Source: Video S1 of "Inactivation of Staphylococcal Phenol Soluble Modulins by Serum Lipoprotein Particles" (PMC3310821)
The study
PSM are small peptide toxins of S. aureus that can activate, attract and lyse neutrophils. The authors test how human serum affects these activities, and ask whether the bacteria might make PSM after being taken up by neutrophils.

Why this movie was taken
To follow a PSMα reporter in live bacteria given to neutrophils. S. aureus strain MW2 carries a plasmid in which the PSMα promoter drives GFP (green = promoter activity). Bacteria from very early log phase were opsonized with human serum and added, about 10 per cell, to freshly isolated human neutrophils adhering in a serum-coated flow cell at 37°C. Single panel: bright field merged with the GFP channel, 40× objective. The caption identifies a micro-colony of reporter bacteria in the upper right corner. Filming starts 15 min after phagocytosis, with an image about every 5 min; the printed clock runs from 0 to about 3 h 39 min. Scale bar 25 µm.

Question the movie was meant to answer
Is the PSMα promoter active in the bacteria during filming, and if so, when and where?

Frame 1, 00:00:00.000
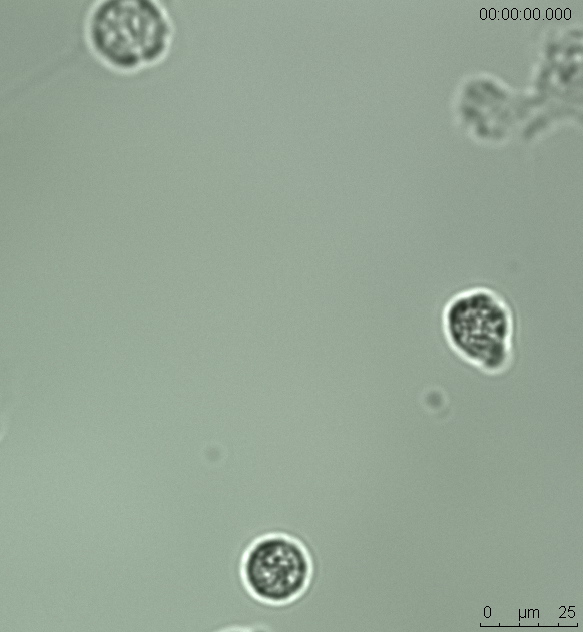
Human neutrophils are meeting *S. aureus* here. Serum opsonins, antibody and complement fragments, let Fc and complement receptors bind the bacteria and pull them into phagosomes, which fuse with granules and fill with oxidants and antimicrobial proteins. From other work, PSMα transcription is switched on directly by AgrA, the response regulator of the agr quorum-sensing system, when secreted autoinducing peptide accumulates. A phagosome could concentrate that peptide around very few bacteria, and so could a dense cluster outside cells. Early-log bacteria should start with agr largely off, so new GFP would report promoter activation, delayed by GFP synthesis and maturation; it would not measure PSM peptide or its toxicity.

At clock zero, 15 minutes after phagocytosis, no GFP stands out above background, so the promoter is silent or below detection. The isolated neutrophils keep sharp outlines and dense, granular cytoplasm, suggesting they are intact; two are rounded and one has a blunt bulge, perhaps a pseudopod. Ingested cocci, about 1 µm wide, cannot be told from granules and nuclear lobes. In the corner where the caption places the micro-colony, a paler granular body adjoins an irregular clumped mass, possibly bacteria, spread or damaged neutrophils, or both. Their location inside or outside cells remains unresolved.

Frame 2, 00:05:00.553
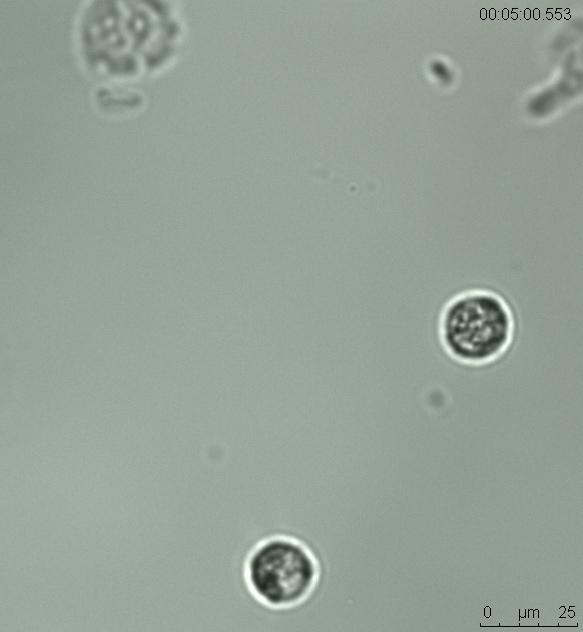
The neutrophils are remodelling actively, while the PSMα reporter stays undetectable, so 20 minutes after phagocytosis the promoter is still silent or has not yet produced enough mature GFP. The cell with the blunt bulge has pulled it in and become round, which supports a pseudopod retracted by actomyosin. The lower round cell has shifted its granules or nuclear lobes to one side.

The uppermost neutrophil is broader and paler, probably flattening through β2 integrins onto the serum coat, although early swelling or membrane damage could look similar. Beside it, separated by a clear gap, lies a dumbbell-profiled body about 8–10 µm long, the shape of a biconcave erythrocyte seen edge-on, probably carried over from the neutrophil preparation.

In the caption's corner, the paler granular body is gone from its place and the irregular mass has become a blunt extension. *S. aureus* is non-motile, so such reshaping within five minutes suggests that this material is a crawling neutrophil rather than bacteria. A dark body about 5 by 2.5 µm, absent five minutes ago, has settled or been left nearby; it could be a bacterial clump or a cell fragment.

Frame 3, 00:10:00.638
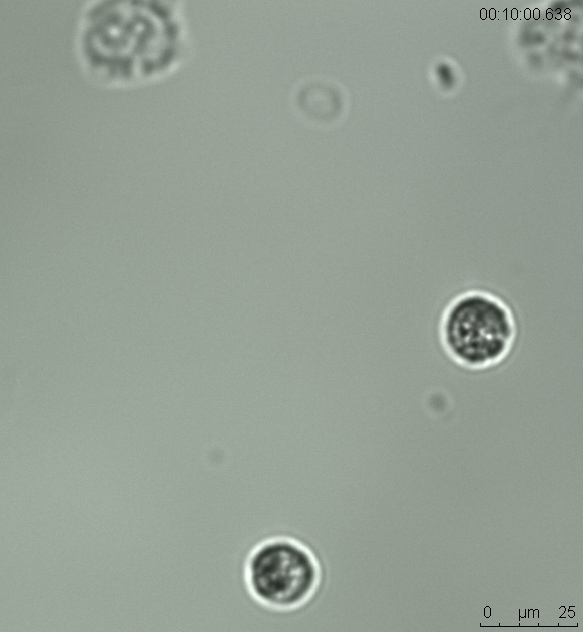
Twenty-five minutes after phagocytosis, the PSMα reporter is still undetectable, including in the caption's corner, so promoter output has not yet produced enough GFP to see. The corner cell has lost its blunt extension and become a broad, granular body much like the spread uppermost neutrophil. A neutrophil pulling in a pseudopod or tail and flattening there would explain this, strengthening the view that the visible mass is largely host cell; bacteria inside it cannot be resolved.

The uppermost neutrophil remains spread, with its granular contents rearranged but no collapse, which makes rapid lysis less likely. The erythrocyte-like body has left its side, and a tilted disc with a pale centre, probably the same cell tumbling in the medium, now lies about 50 µm away.

Both round neutrophils stay sharply bounded while their contents rearrange, suggesting intact membranes. The small dark body turns slightly without evident growth.

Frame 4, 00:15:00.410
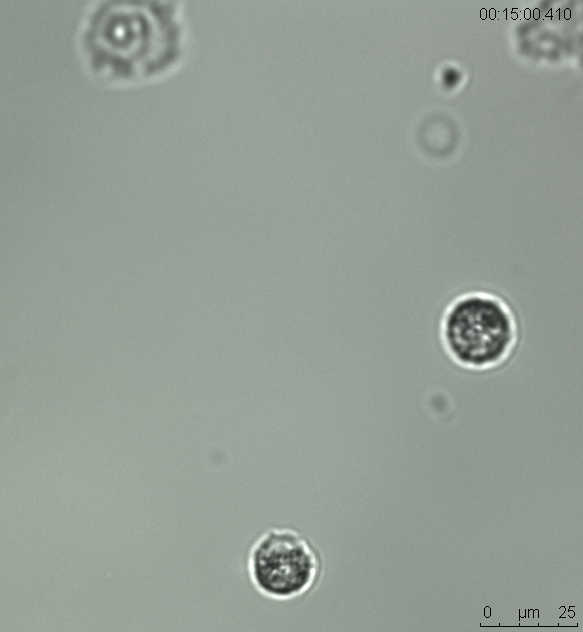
The lower round neutrophil has broken its symmetry. It now has a paler, scalloped cap on the side facing the other round cell, with its granular contents packed behind it. Branched actin growing under the membrane excludes granules, so this is probably a ruffle or early pseudopod; a bleb, where membrane lifts off the cortex, could look similar. The other round neutrophil stays smooth and sharply bounded.

The uppermost neutrophil remains spread and now shows a bright centre ringed by darker material. This could be a vacuole, a phagosome or regrouped nuclear lobes, and a focus change could exaggerate it. The corner cell has drawn up its lower margin, consistent with continued crawling or retraction.

The PSMα reporter is still undetectable 30 minutes after phagocytosis, in the corner and elsewhere. A similar pale ring now lies about 30 µm away, near the small dark body; if it is the same one, it is drifting freely rather than attached to a neutrophil. The dark body looks more compact, probably from turning.

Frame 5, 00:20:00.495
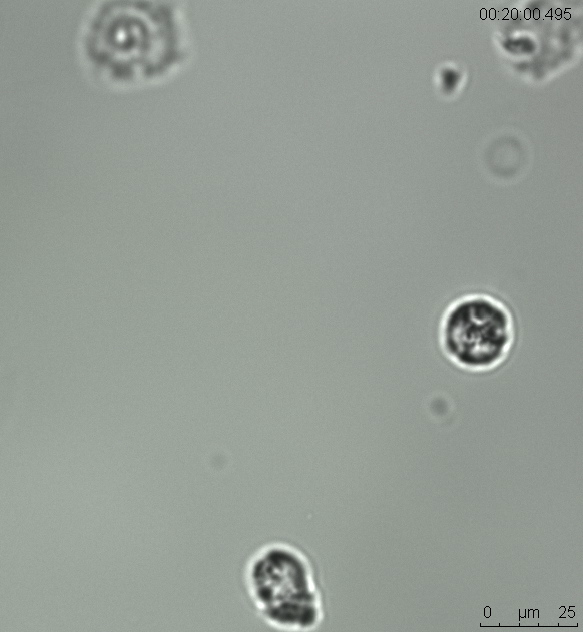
The lower neutrophil has polarized and begun to move, but away from the other round cell, so the scalloped cap I called an early pseudopod was probably a transient ruffle or bleb rather than a lasting front. Its far side has advanced about 8 µm and the opposite margin has followed by about 4 µm, as expected if actin-driven protrusion is coupled to myosin contraction at the rear. The other round neutrophil stays in place with an intact outline, but its contents have sorted into dense masses and clear patches, perhaps shifting nuclear lobes and phagosomes.

The corner neutrophil has spread back out, and a compact dark body about 8 µm long now lies at its edge. This could be clustered bacteria, nuclear lobes or a thickened fold; whether it is inside the cell is unclear. It carries no visible GFP, so PSMα promoter output remains undetectable 35 minutes after phagocytosis. The uppermost neutrophil remains spread, and the pale ring, if the same one, has drifted another 17 µm or so.

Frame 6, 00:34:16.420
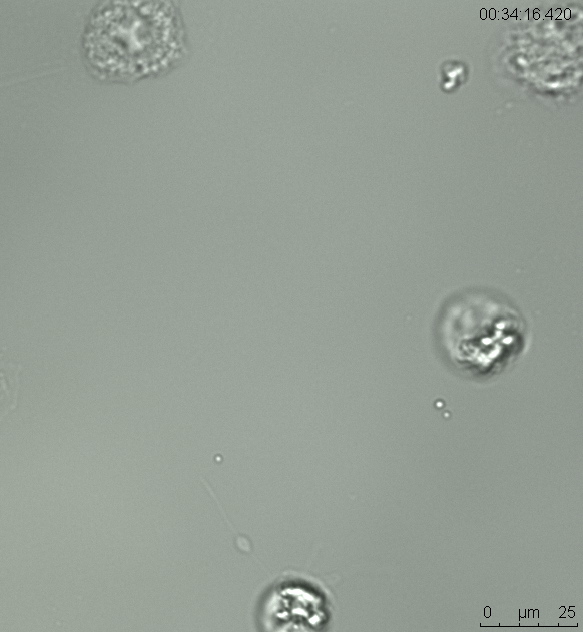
The neutrophils are still anchored to the glass and remodelling, while the PSMα reporter remains undetectable about 49 minutes after phagocytosis, even in the corner. Focus now lies nearer the glass, so changes in apparent size and brightness need caution.

The right-hand round neutrophil has packed its refractile contents into one half and ballooned into a pale, clear half on the other. This could be a large bleb, or swelling with loss of cytoplasmic organisation as the membrane is damaged; defocus could exaggerate its broader outline. The lower neutrophil has shifted slightly from its earlier position and carries a smaller pale zone on one flank, so both round cells may be going through the same change. A thin, beaded thread beside the lower cell is probably a retraction fibre, although it may already have been there out of focus.

The uppermost neutrophil is flat and finely granular, supporting adhesive spreading, and keeps a granule-free patch at its centre, probably nucleus or a vacuole. The small dark body now appears as a lobed cluster, perhaps bacteria or cell debris, without GFP.

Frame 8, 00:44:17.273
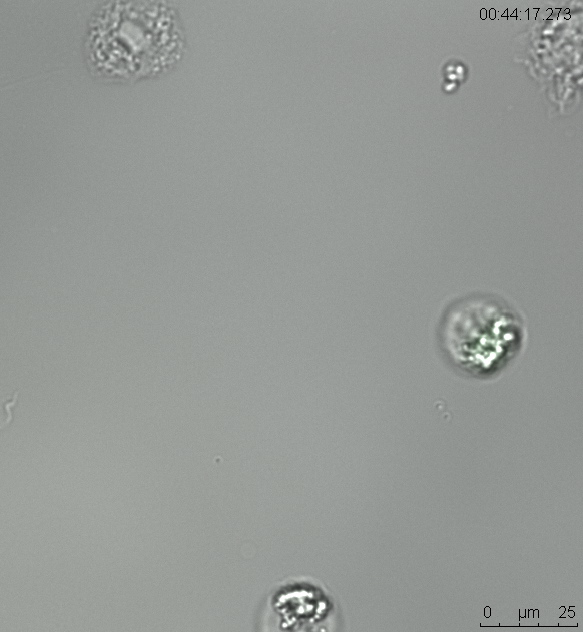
The bacteria associated with the right-hand round neutrophil probably now have an active PSMα promoter: GFP is first detectable here, about 59 minutes after phagocytosis. The weak signal sits in its packed half and is faint or absent in the pale half, as expected from cocci held in phagosomes. Confinement could let autoinducing peptide reach the AgrA threshold. Starvation is another possible trigger: in other work, bacteria inside neutrophils mount a stringent response that raises psmα transcripts within 60 to 90 minutes (PMC3510239). Bacteria on the cell surface or host autofluorescence remain possible. Activation must precede this signal because GFP needs time to mature. The other neutrophils, the corner and the lobed cluster show none.

This host cell keeps its outline, so lysis is not evident. Its pale half has lasted ten minutes, making a transient bleb less likely than swelling or cytoplasmic reorganisation. The lower neutrophil's pale zone has meanwhile widened into a similar balloon, still without clear GFP. The corner neutrophil has drawn back, leaving branched processes, probably retraction fibres. The uppermost cell's pale centre persists, consistent with a real nucleus or vacuole.

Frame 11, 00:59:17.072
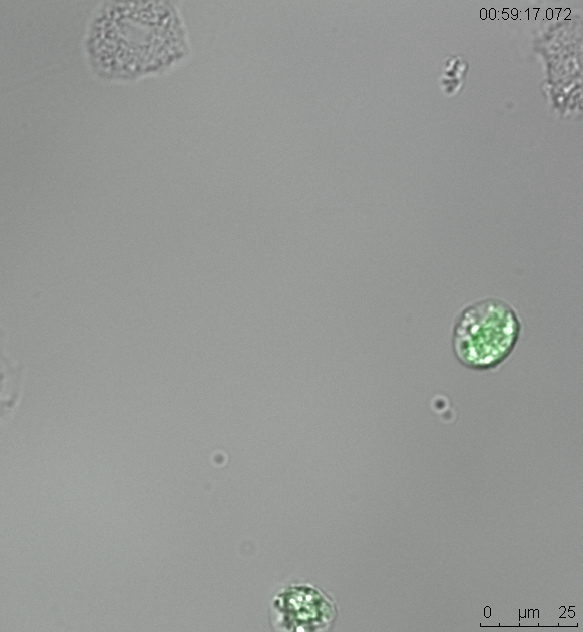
PSMα reporter output is climbing in bacteria associated with both round neutrophils, about ten minutes out of step. In the right-hand cell, total GFP has risen nearly fivefold since 59 minutes after phagocytosis and almost doubles again between 64 and 74 minutes, spreading through most of the cell body. The lower cell shows a trace at about 64 minutes, clear signal at 69 and more at 74. This staggering fits separate compartments switching on at different times, perhaps because of different bacterial loads. The two spread neutrophils and the lobed cluster stay negative, so a general background rise cannot explain it. Autofluorescence from stressed cells is still possible, and single cocci remain unresolved.

Both hosts also lose their pale balloons soon after GFP appears in each: the right-hand cell contracts to a compact oval by 64 minutes, the lower one between 64 and 74. The lower cell is still ballooned when the right-hand one has shrunk at the same focus, so the swelling was real and reversible. A bleb pulled back by the cortex, or leakage of a swollen compartment, could explain it. Outlines stay continuous, so neither cell has visibly lysed.

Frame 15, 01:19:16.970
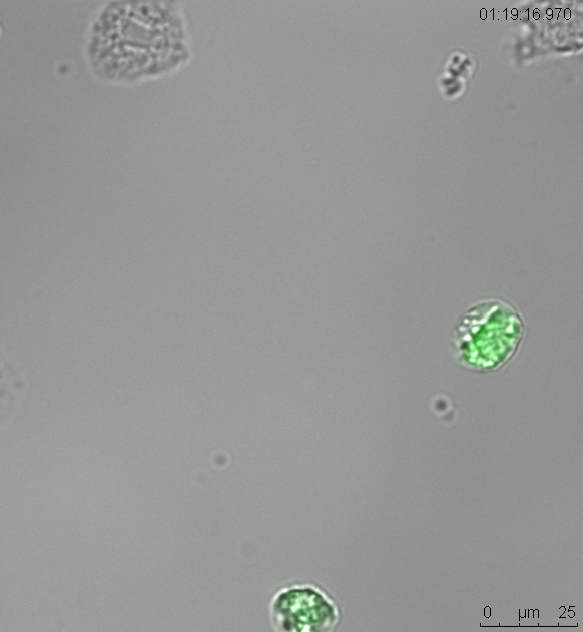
The PSMα reporter keeps accumulating in both round cells up to about 94 minutes after phagocytosis, roughly doubling in each over these 20 minutes. In the right-hand cell, GFP now fills a well-defined region, which stops expanding after about 79 minutes, beside a patch of refractile granules or vesicles with little GFP. This could be a crowded phagosomal compartment, but the even fill without resolvable cocci would also fit GFP leaked from bacteria, or autofluorescence of a dying host cell.

Both hosts freeze internally as the signal climbs: from about 79 minutes their granules and dark spots hold nearly the same arrangement from one image to the next, whereas earlier their contents shifted every five minutes. The uppermost neutrophil keeps rearranging at the same focus, so the stillness is not an imaging effect. Their cytoskeletons have probably stalled, and a continuous outline therefore does not show that these cells are alive or their membranes impermeable.

The corner neutrophil remains motile: it spreads, then retracts toward the field edge. It, the uppermost neutrophil and the lobed cluster remain GFP-negative, although the background now reads exactly zero, so faint reporter output could be cut off.

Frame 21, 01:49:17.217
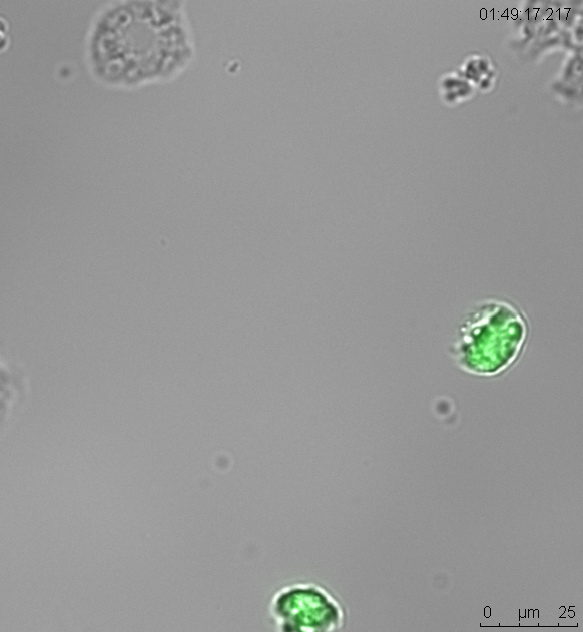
The small lobed cluster is probably the micro-colony named in the caption: it grows from about 12 to 16 µm long over these 30 minutes, and its projected area rises by about three-quarters, having begun as a dark body of about 5 µm. Such a rate fits dividing cocci whose daughters stay attached, although opening of the two lobes contributes to the length. These apparently extracellular bacteria grow without visible GFP, so growth and clustering have not yet raised PSMα promoter output to detection by about 124 minutes after phagocytosis; autoinducing peptide may diffuse away into the medium.

In both round cells, reporter signal stays confined. It rises by about two-thirds in the lower one but by only a fifth in the right-hand one, which is levelling off. Sustained accumulation favours bacterial GFP synthesis over autofluorescence, and the near-frozen granules of both hosts still suggest stalled cytoskeletons.

The uppermost neutrophil's clear centre rounds up and widens late in this interval, pushing granules outward, perhaps a swelling vacuole or nucleus. The corner material keeps reshaping, and a second granular lobe, possibly another neutrophil, enters. Both remain GFP-negative.

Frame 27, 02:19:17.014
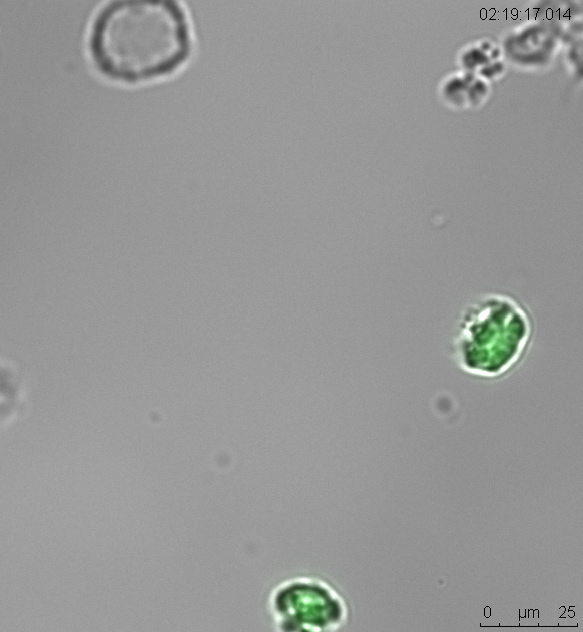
The uppermost neutrophil has probably died. At 01:54 its granules form a thin, sharply focused rim around a much wider clear centre, and by 01:59 the cell is a smooth ring that hardly changes for the next 20 minutes, although it had rearranged in every earlier image. A swollen, decondensed nucleus would look like this: in other work, chromatin of spread neutrophils swells until it fills the cell before traps are released (PMC10418979). One giant vacuole is an alternative, and no DNA marker decides. It shows no GFP, so its death cannot be tied to visible promoter activity inside it.

PSMα reporter signal stays confined to the two round cells but no longer rises, and falls by roughly a fifth in the right-hand cell and somewhat less in the lower after 01:59. The two cells dim together as their rims blur, so defocus is the simplest cause, though bleaching or slower synthesis could add. The bright clumps at 01:54 are refractile host granules in sharper focus; GFP still fills each region evenly, so cocci remain unresolved.

The micro-colony keeps growing, its lobes enlarging and spanning about 22 µm, still without visible GFP. A motile corner neutrophil repeatedly changes shape and now lies beside it, without visible engulfment; attraction or chance could explain this.

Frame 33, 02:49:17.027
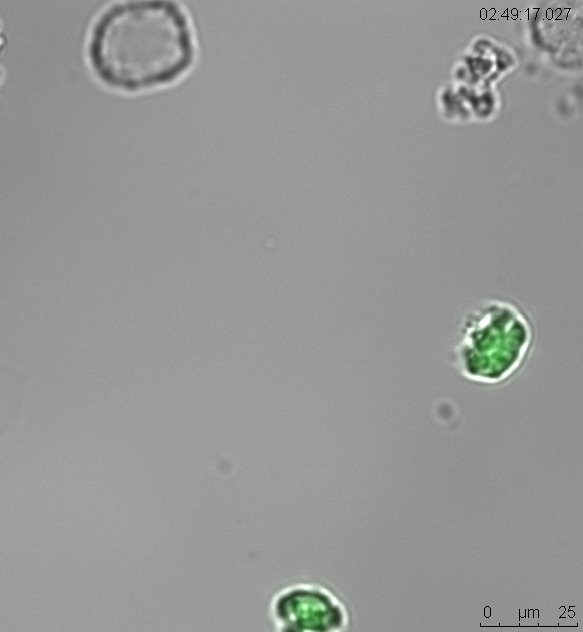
The micro-colony keeps dividing while the GFP-positive bacteria in the two round cells show no visible expansion. The colony's lobes bulge and broaden, mostly after 02:34, and now span roughly 27 µm. This fits daughter cocci staying attached and pushing outward, and it shows that the medium and serum still support growth. The PSMα reporter remains undetectable there about 184 minutes after phagocytosis, perhaps because autoinducing peptide is diluted below the AgrA threshold, though dim GFP below the display cutoff cannot be excluded.

In both round cells, GFP keeps its territory; it dims in parallel to a low around 02:39 and partly recovers by 02:49, as focus blurs and sharpens. Both hosts' granules keep their pattern. Those bacteria are probably growth-arrested, packed to capacity or dead; a stringent response, which halts proliferation while inducing PSM (PMC3510239), would fit arrest with the promoter on. Since GFP is usually stable, its persistence no longer proves that the promoter is active.

The corner neutrophil moves away from the colony without visibly engulfing it, which weakens the idea of sustained attraction. At 02:49 a broad, rounded granular cell occupies the corner, either spreading or swelling. The uppermost ring-like cell stays unchanged, as expected if dead.

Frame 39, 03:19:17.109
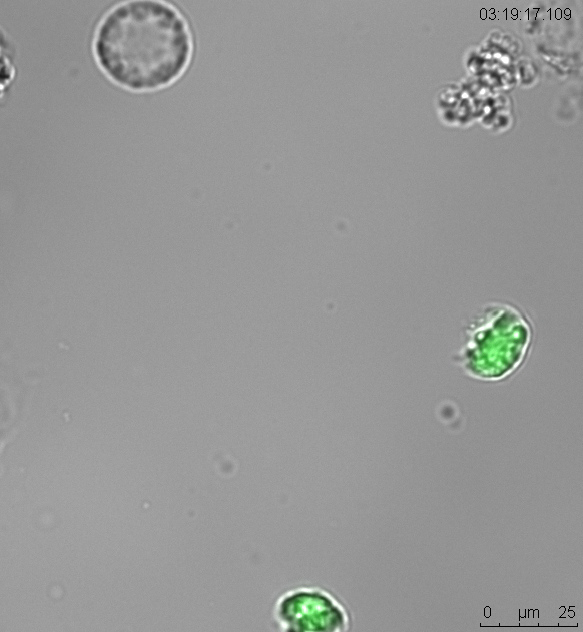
The extracellular micro-colony keeps growing with its PSMα reporter undetectable about 214 minutes after phagocytosis, while the bacteria in both round cells remain GFP-positive. The colony lengthens from roughly 27 to 29 µm and widens from about 16 to 20 µm, and small knobs emerge mainly after 03:04, as expected if attached daughter cocci push outward. Growth and crowding alone have therefore not raised its promoter output to detection.

In both round cells, GFP brightens from about 03:04 by a similar proportion, without occupying more space, just as focus sharpens. Two separate bacterial populations are unlikely to renew promoter output in the same five minutes, so focus is the better explanation, and the bacteria may still be arrested or dead. Both hosts' granules stay nearly fixed.

The ring-like uppermost cell becomes almost perfectly circular, probably as residual adhesions release and membrane tension rounds it passively. The corner cell loses its rounded border and looks thin and patchy, either flattened or lysed; without visible GFP nearby, PSM cannot be blamed.

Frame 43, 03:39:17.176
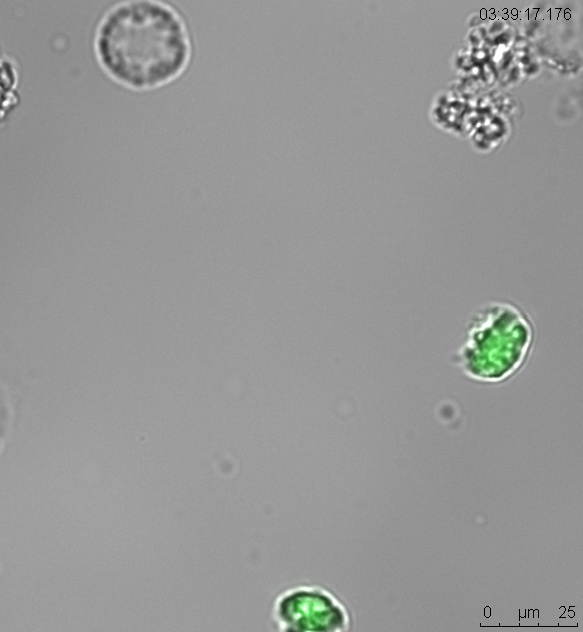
The extracellular micro-colony is still growing with no detectable PSMα promoter activity 234 minutes after phagocytosis, while the reporter in both round cells holds steady. The colony's long axis extends from about 29 to 34 µm. A knob pushes outward after 03:29, and finer granular material, probably a thinner layer of cocci, appears between the lobes. Dilution of autoinducing peptide could keep agr off. In other work apolipoprotein B also sequesters that peptide, but for MW2's agr type III this needs oxidised rather than native LDL (PMC3573103). Nutrient-fed bacteria would also lack the starvation signal that raises psmα transcripts inside neutrophils (PMC3510239). Plasmid loss, or GFP below the display cutoff, could darken the colony too, so the contrast does not prove that confinement is the switch.

GFP in the round cells neither spreads nor brightens. Both hosts' granules stay fixed, and the ring-like cell remains inert. A GFP-negative granular cell at the edge near it withdraws and returns, perhaps a motile neutrophil. Overall, the movie supports promoter activation in neutrophil-associated bacteria, detectable from about 59 minutes, but does not show that PSM killed their hosts.

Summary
Serum opsonins let neutrophils bind and engulf *S. aureus*. In other work, PSMα is switched on directly by AgrA when autoinducing peptide accumulates (PMC3573103), and inside neutrophils it also needs a starvation-linked stringent response (PMC3510239). Early on (clock 0–20 min) the neutrophils remodel, spread and crawl, with no detectable reporter. By 34 min both round cells carry a pale balloon-like half. GFP first appears in the right-hand round cell at about 44 min (59 min after phagocytosis) and clearly in the lower one at about 54 min. It climbs continuously in both to about 1 h 44–1 h 54 min, the right-hand cell levelling off first, then roughly holds; later dips and recoveries run in parallel and follow focus. Each balloon shrinks within about ten minutes of GFP appearing, and from about 1 h 04 min the granules of both hosts stop rearranging, though outlines remain largely continuous. Meanwhile a small body, probably the caption's micro-colony, grows from about 5 to 34 µm, as expected of dividing cocci that stay attached, without detectable GFP. The uppermost neutrophil, also GFP-negative, becomes an inert ring by 1 h 59 min and probably dies, while a corner neutrophil stays motile for much of the movie.

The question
Partly answered. The PSMα promoter is probably active in bacteria associated with the two round neutrophils. Signal is absent at 0 and 15 min, first detected at 44 min and about five times stronger by 59 min; activation must come earlier because GFP has to mature. The continued rise to about 1 h 44 min supports sustained synthesis, but the later plateau (2 h 19 min, 3 h 39 min) could be stable GFP. The growing micro-colony stays dark throughout, so the visible reporter is not simply following growth, but the displayed background is cut to zero from about 1 h 04 min, so weak promoter activity there could be hidden. Single cocci are unresolved and there is no promoterless control, so phagosomal location and autofluorescence remain open. The movie does not measure PSM peptide or show that PSM killed a host.

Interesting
1. The extracellular colony grows while dark, whereas the GFP-positive region stops expanding after about 1 h yet keeps brightening. Starvation in the phagosome would explain both arrest and induction; peptide dilution, serum sequestration of the peptide or plasmid loss could instead explain the dark colony. The contrast is clear (high confidence), its cause is not. Test: unclipped GFP intensities, *agr* and stringent-response mutants, lipoprotein-depleted serum and a constitutive second reporter.

2. The uppermost neutrophil's clear centre widens and the cell becomes a smooth ring between about 1 h 49 min and 1 h 59 min, without GFP. This resembles the nuclear swelling that precedes neutrophil extracellular trap release in other work (PMC10418979), or a giant vacuole, perhaps a death independent of visible promoter activity. Death is likely, its type uncertain. Test: DNA and membrane-integrity dyes, with uninfected controls.

3. Both round hosts lose a pale balloon and then freeze internally as their GFP rises, while a GFP-negative neighbour keeps rearranging at the same focus. Their cytoskeletons may have failed before overt rupture; the sequence is clear in both cells, but with two cells causality is unknown. Test: actin and permeability probes with wild-type and PSMα-deletion bacteria.

